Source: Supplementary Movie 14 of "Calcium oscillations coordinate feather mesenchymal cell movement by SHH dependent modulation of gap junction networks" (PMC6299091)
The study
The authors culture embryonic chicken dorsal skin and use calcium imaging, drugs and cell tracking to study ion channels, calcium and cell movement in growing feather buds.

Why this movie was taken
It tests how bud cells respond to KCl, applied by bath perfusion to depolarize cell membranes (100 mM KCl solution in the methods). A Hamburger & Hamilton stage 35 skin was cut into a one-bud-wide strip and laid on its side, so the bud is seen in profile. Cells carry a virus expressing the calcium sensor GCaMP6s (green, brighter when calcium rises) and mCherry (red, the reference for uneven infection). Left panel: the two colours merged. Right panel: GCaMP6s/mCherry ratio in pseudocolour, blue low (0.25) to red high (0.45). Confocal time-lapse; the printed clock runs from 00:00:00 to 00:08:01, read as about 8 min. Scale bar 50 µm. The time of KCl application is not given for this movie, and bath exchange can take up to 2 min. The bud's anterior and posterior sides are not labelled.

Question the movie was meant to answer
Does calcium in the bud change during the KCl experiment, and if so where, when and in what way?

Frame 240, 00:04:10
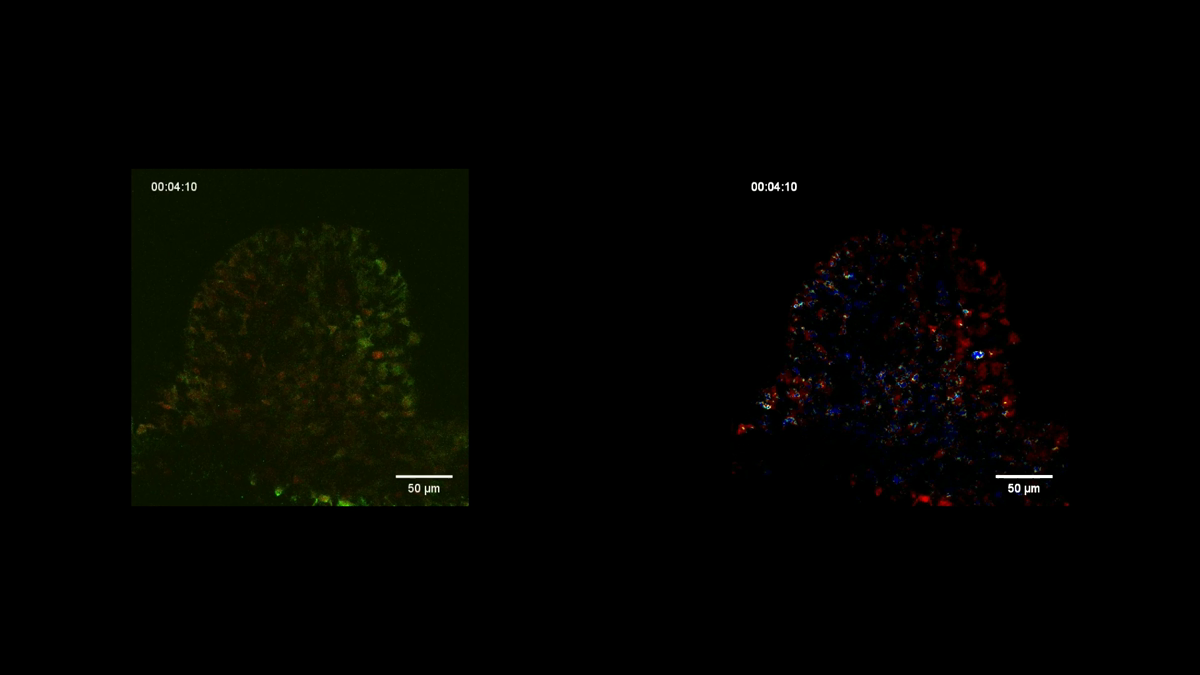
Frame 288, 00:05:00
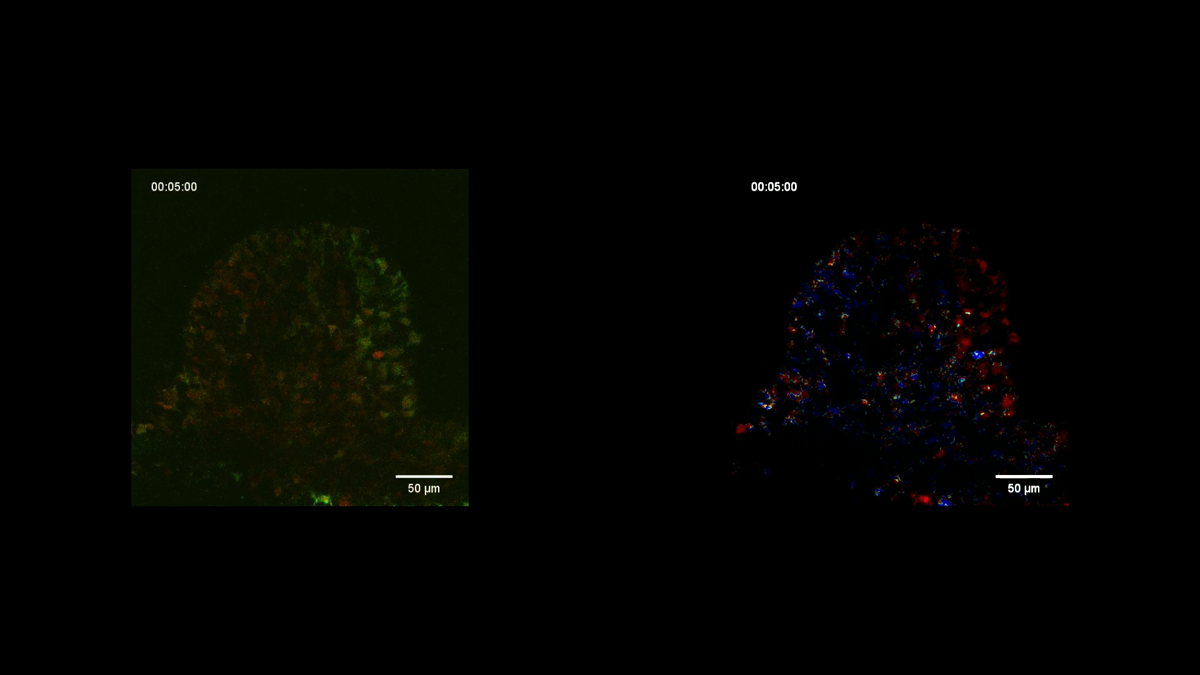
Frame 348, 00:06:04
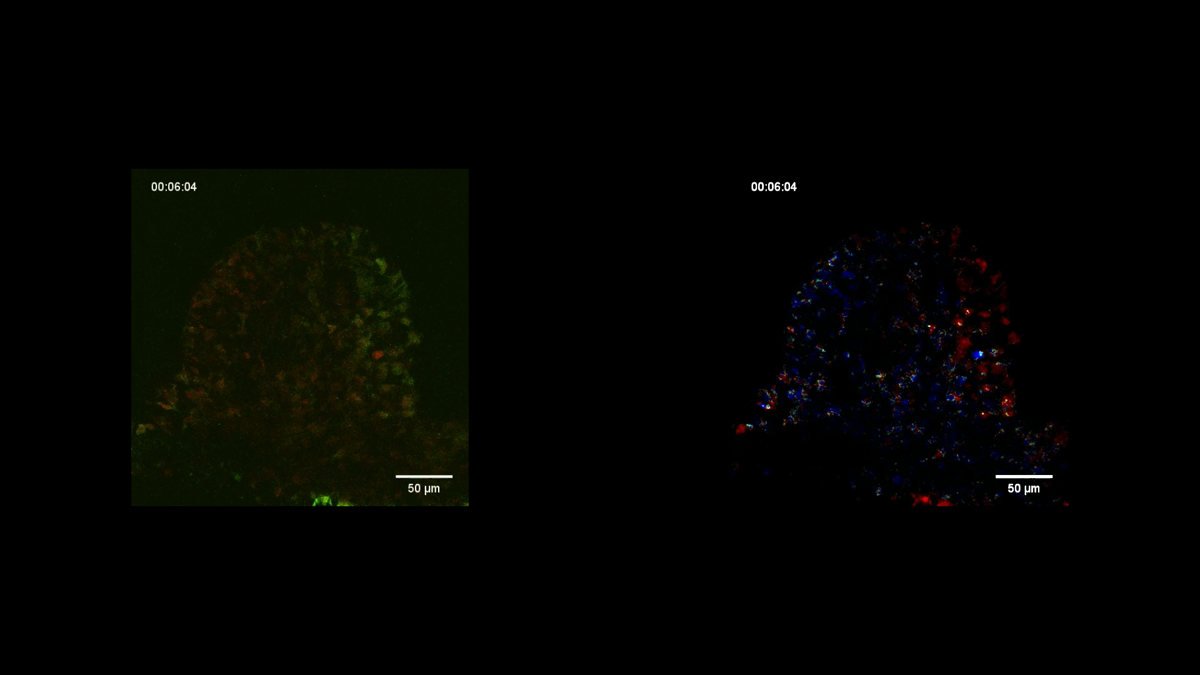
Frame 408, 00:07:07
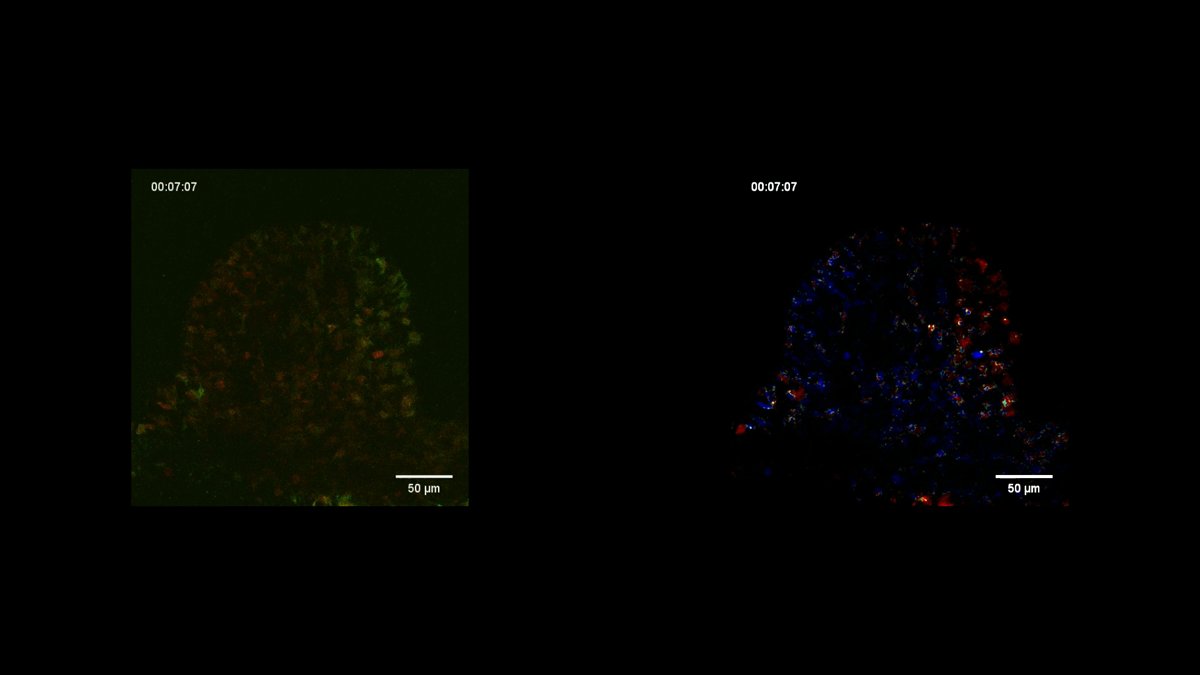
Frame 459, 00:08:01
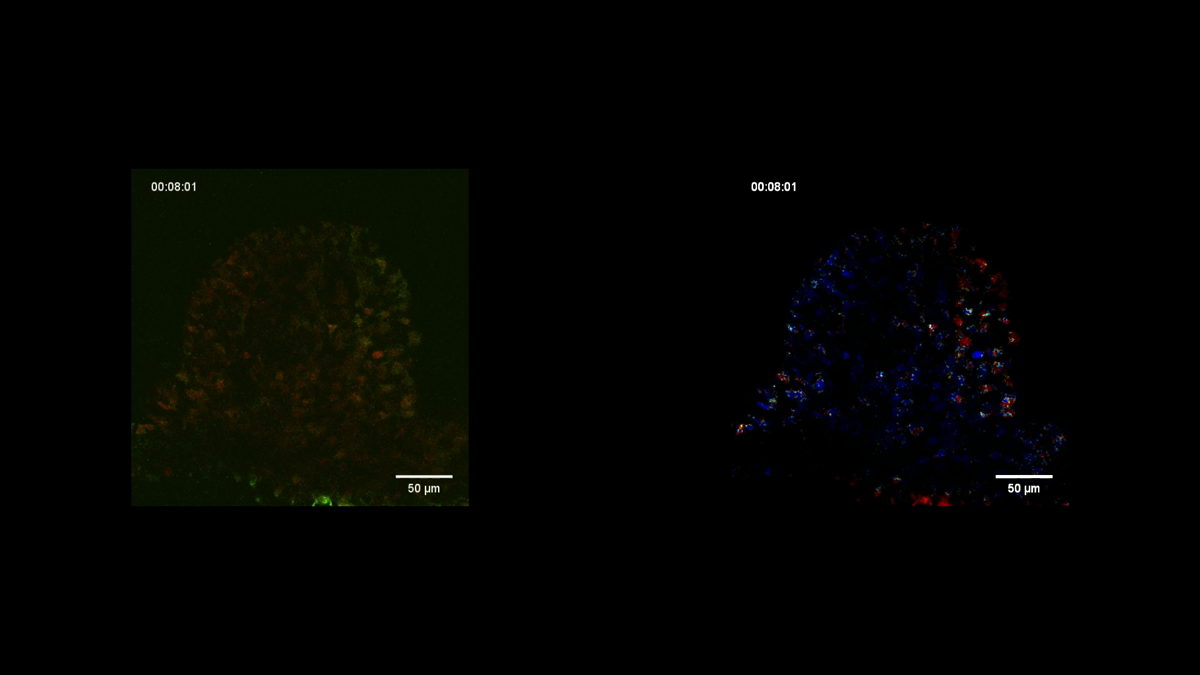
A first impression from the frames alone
Recovery has two phases, with a plateau held mainly in the responding flank. Seen: calcium falls fast everywhere after the peak, but the flank then holds about half of its rise from roughly 00:05:14 to 00:06:25 and still keeps about a fifth at the end, while the opposite flank is close to rest. Known: voltage-gated entry stops soon after repolarization, and store-operated entry can sustain calcium. Inference: a second calcium source, or a regenerative depolarized state, outlives the potassium pulse in this territory. Slow local washout or a saturated pump remain possible.

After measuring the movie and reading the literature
Calcium recovery pause reaches beyond the responding flank
After a potassium pulse, calcium in this one feather bud falls, pauses for about 75 seconds and falls again; the pause appears in 65 of 75 patches of the responding flank but also in 88 of 135 patches elsewhere, with similar timing, so it does not by itself reveal a special calcium source in the flank.

What cannot be tested comes first. No bath tracer, voltage dye or blocker was used during recovery, so the cause of the late calcium phase is unknown, and the paper's own plot of this recording (Supplementary Fig. 8a) could not be opened, only its legend.

What is seen is a pause. Calcium peaks near 270 s, falls fast until about 309 s, stays nearly level until about 385 s, then falls again. Raw green shows it while flank red is almost flat, and a bright non-responding cell does not. Saturation and repeated images were excluded.

The pause is not confined to the responding flank. It is present in 65 of 75 flank patches, 67 of 88 middle patches and 21 of 47 on the opposite side. Group averages break at similar times, although the second break on the opposite side is poorly dated.

The first reader was right that the flank holds more: 0.44 of its rise against 0.32 and 0.19, and 0.55, 0.42 and 0.33 after correcting for drift. Part of the apparent return to rest opposite is drift and signal loss. The rest follows response strength. A straight-line model does give the flank a steeper relation (0.19 +/- 0.035), but allowing the relation to curve removes the flank term (0.000 +/- 0.011), and patches matched for strength up to 1.0 hold similar fractions, or less, in the flank. Above that the patches are nearly all in the flank, so strength and place cannot be separated; a special property of the strongest cells remains possible.

The pause was not found in the average traces of Movies 1, 2, 3 or 5. Patch counts in the three strips are 18 of 78, 13 of 112 and 12 of 208. Movie 3, as strong or stronger, declines smoothly, with slower recovery in its strongest patches. Movie 14 is also the late one: it peaks after the KCl label ends, and the Methods call solution exchange slow.

I infer, at about 45%, that a shared drive such as uneven potassium washout stalled and then resumed. Against this, the pause outlasts the stated 2 min exchange, and strong cells keep a larger share. Slow clearance in strong cells (22%) and a coupled network (15%) follow; a flank-restricted second source is about 10%.

The paper's 'biphasic' means a rise then a fall; no passage I read discusses a recovery plateau. This is one pause in one bud. Repeating the pulse with a bath tracer would decide.

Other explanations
1) Amplitude-dependent slow clearance (mitochondrial uptake then release, saturated pumps), about 22%. For: fraction held grows with peak, curvature 0.31 +/- 0.03; strong tiles slower in Movie 3. Against: similar break times in strong and weak groups; Movie 3, with at least as large ratio rises, has a pause in only 12 of 208 tiles. Untested.
2) A coupled network staying depolarized or making a slow endogenous transient, about 15%. For: synchrony; gap-junction coupling and slow synchronized oscillations in the paper. Against: no such event before KCl here or after it in four other movies. Untested.
3) Flank-restricted second source such as CRAC entry or a regenerative state (first reader), about 10%. For: fraction held and half-fall time are greatest on the right; linear interaction 0.19 +/- 0.035; the strongest tiles are nearly all there. Against: term is zero when curvature is allowed; matched bins agree or favour the other side in the three bins up to 1.0. No blocker data.
4) Optical artefact alone, about 5%. For: drift of 1-3 px, left red loss. Against: pause in raw green, flat background, nearly flat right red, none in the non-responding cell (one cell only). Drift does enlarge left-right contrast.
5) Other, about 3%.

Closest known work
Nearest is PMC6299091 (source, opened): same recording, with the KCl rise, cell heterogeneity and rise-then-fall cells. Its Fig. 3g shows slow decline after bath KCl in dissociated cells. Not described there: the pause and its spread beyond the flank.
PMC3221679 (opened): chick chondrogenic mesenchyme; 20 mM KCl gives a large transient that declines steadily during continued depolarization. Same kind of stimulus and tissue class; no washout pause.
PMC11161087 (opened): feather gap junctions; no match for KCl, GCaMP, Ca2+.
PMC4747524, PMC8745631, PMC5742109, PMC12126608: search abstracts only, not opened; calcium stores, mitochondria or store-operated entry in other cell types.
Neuronal mitochondrial plateaus after depolarization are recalled from established knowledge, not verified here.
What is left as new: a description of one pause in one bud, cause unknown.

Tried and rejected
Rejected as cause of the pause: saturation, splicing and background change, red loss (green alone shows it). Narrowed after re-checking: my earlier 'tissue-wide' and 'territory adds nothing' claims. A linear interaction is significant and only 21 of 47 left tiles pass; the null for territory holds only when a curved dependence on peak is allowed, and cannot be tested for the strongest uncorrected tiles because all 30 are on the right. Earlier matched bins had only 11-13 right tiles. Drift correction rests on one non-responding cell and assumes the whole tissue drifts alike. Slope windows for the pause count were set from Movie 14's own break times, so counts in other movies are for the same window after their peaks and could miss a pause at another time. Nifedipine and carbenoxolone movies were not opened: little KCl response to recover from (Fig. 2g,h). Time axes of other movies are approximate in a check and scaled to the printed clock for the strips in checks.

